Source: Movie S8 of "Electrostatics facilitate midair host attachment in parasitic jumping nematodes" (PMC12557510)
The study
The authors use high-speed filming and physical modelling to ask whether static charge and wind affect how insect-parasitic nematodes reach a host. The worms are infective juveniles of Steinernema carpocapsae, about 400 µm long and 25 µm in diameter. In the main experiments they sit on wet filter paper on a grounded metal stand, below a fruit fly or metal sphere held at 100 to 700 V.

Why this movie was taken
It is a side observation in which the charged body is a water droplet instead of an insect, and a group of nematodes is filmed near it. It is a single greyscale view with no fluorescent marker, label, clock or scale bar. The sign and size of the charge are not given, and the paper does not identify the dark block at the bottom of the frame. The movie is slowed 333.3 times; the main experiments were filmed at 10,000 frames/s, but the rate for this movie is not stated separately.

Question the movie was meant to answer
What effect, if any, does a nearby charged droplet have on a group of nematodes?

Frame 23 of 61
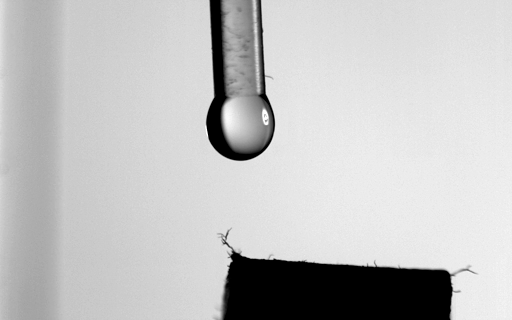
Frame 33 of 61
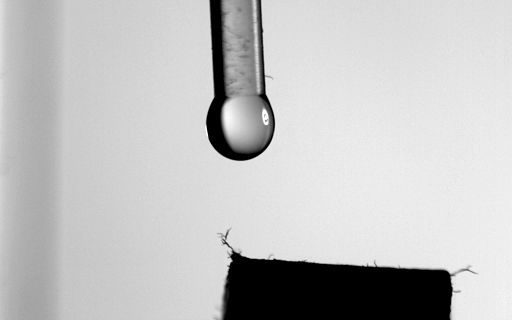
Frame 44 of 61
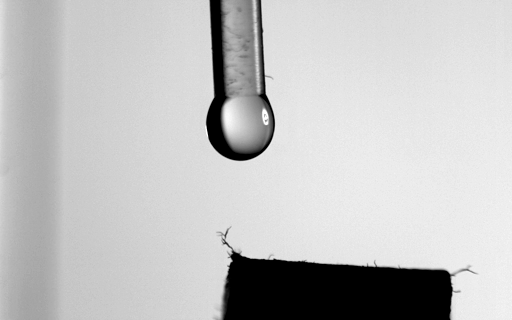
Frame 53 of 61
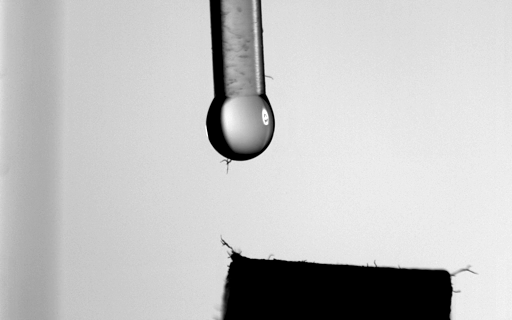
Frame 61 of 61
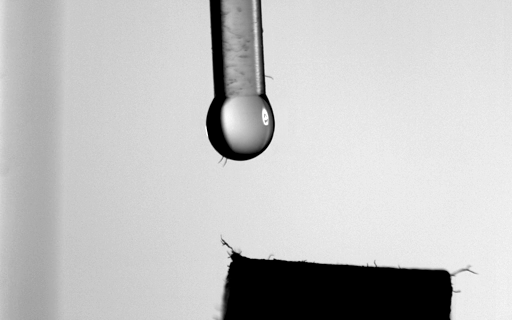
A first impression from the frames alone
The group splits at a worm-to-worm joint: tip worms are taken and base worms are left behind. Frames: the upper cluster leaves as one unit, while the stalk and the short worms at its base stay on the block. Inference: a chain of worms may act as a collective antenna that raises tips into the gap and concentrates the field there, so position in the tuft decides who is transferred. Base worms would lift others without travelling themselves. The background describes individual worms, so this fission of a group, and any unequal benefit, is worth separate study.

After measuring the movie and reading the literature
Charged droplet tears off only a tuft's tip
In the one event filmed, a charged water droplet pulled off the top of a clump of worms and left the lower part standing; whether clumping helps worms cross the gap, or a worm's place in the clump decides who travels, was not tested.

The claim that matters most, that clumping lifts some worms at others' expense, cannot be tested here: there is one event, no uncharged control, no known charge and no matched single worm.

What is seen is clear. A branched clump stands at the corner of the block below a hanging droplet. Its upper part leaves as one unit and its lower part stays. About 57% of the clump's darkness remains. The number carried is uncertain, about two to five worms by darkness and at least two by free ends.

Two details go beyond the first reader. The cluster creeps upward from the first frames, by about one pixel at frame 40, while the droplet stays still; it then necks and parts at frames 46-48. And the stalk steps sideways as it parts, by up to 1.7 px in one row by centroid, though registration of the whole stalk gives only 0.3 px. Both agree in direction. I infer that it was under tension.

The simplest cause is the paper's own: wet worms on grounded paper take on induced charge and are pulled across without jumping. The movie alone does not prove this. In an ideal upright conductor the tension is greatest at the base and about four fifths of that at this joint, so the break would mark a weak contact rather than only the strongest field.

The antenna idea is plausible but undecided. The same formula gives the top piece almost three times the lift it would feel alone. But this clump is both tallest and nearest, and the stalk, about three strands thick, may be partly paper fibre. Then neither a worm-to-worm joint nor worms left behind in the stalk would be certain.

Other movies give 0 of 5 repeats of a split. In S7 a lone worm comes off at the paper. Shorter worms nearer the syringe tip stay, which favours height, but an equally tall strand farther away stays too, which does not. In S1-S3 only jumpers travel, under unmatched conditions. S9 shows spores.

The paper reports the group's detachment; the passages, Figs 1 and 3 and SI Fig. S1 that I examined do not mention a split. The nearest opened outside work is on ticks, some partly lifted while gripping a grounded plate. C. elegans work cited by the source may already describe group transfer, but I could not open it. What is left as new is small: one clump broke partway up.

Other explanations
1. The stalk is paper fibre, or fibre plus worms, so tip worms left a fibre and no worms were left behind in the stalk. FOR: long strands at paper corners in S7 and S3 never leave; the stalk is thicker than one strand. AGAINST: its side branch and short filament look worm-like. About 35%.
2. Nearness to the droplet, not tuft height, chose these worms. The tuft tip is about 67 px from the droplet's lower edge, surface worms about 100, right-corner tuft about 265 (from coordinates). The tuft is both tallest and nearest, so the two cannot be separated. About 60%, compatible with the best explanation.
3. One worm jumps and drags others. AGAINST: jumps are preceded by a loop formed over about 950 ms (Fig. 1B) and none is seen; the cluster keeps speeding up in flight. The clip is only about 6 ms if filmed at 10,000 frames/s. Under 7%.
4. Air flow or droplet motion. AGAINST: droplet and neighbours still. There is no uncharged control. Under 5%.
5. Splice or image artefact. Under 1%.

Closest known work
NEAREST OPENED: PMC12557510 (source, opened in passages): same event, reported as group attraction and detachment. Left as new: only that the group broke partway, after slow creep, with a step in the remaining stalk.
PMC7616434 (ticks, opened in passages): at 750 V, 75% were fully lifted from a grounded plate and 15% partly lifted while holding on. Same pull against grip; differs in using individuals.
PMC10940270 (S. carpocapsae aggregation in sand, opened in passages): aggregation only; no electrical passage found.
PMC6010524 (particles moved electrostatically to a water drop; search abstract only): not opened.
C. elegans pulled off by charged bumblebees: cited by the source as ref. 33, not found by search. From memory it reports a column of worms transferred together; a lead, not a test. If right, group transfer is already known.

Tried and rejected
Other responders: base shorts, surface worms and right-corner tuft showed no motion above 0.04 px, while the same method found the stalk's shift of about 0.3 px. Droplet approach as trigger: none before contact. Passive detachment in S1-S3: first-to-last difference images and sampled frames show posture changes and jumpers only; these have larger gaps and stated 100-700 V in the main experiments, so they are not matched negatives. S7 as a height test: mixed. Shorter worms at x 110-160 (tops at rows 571-577), nearer the syringe tip, stayed while the lone worm (row 559) left, which favours height; a strand as tall (row 558) but farther away also stayed, which goes against height alone. Automatic tracking of the S7 worm picked the wrong object and is discarded. Absolute speed is not given: no scale bar or stated frame rate.

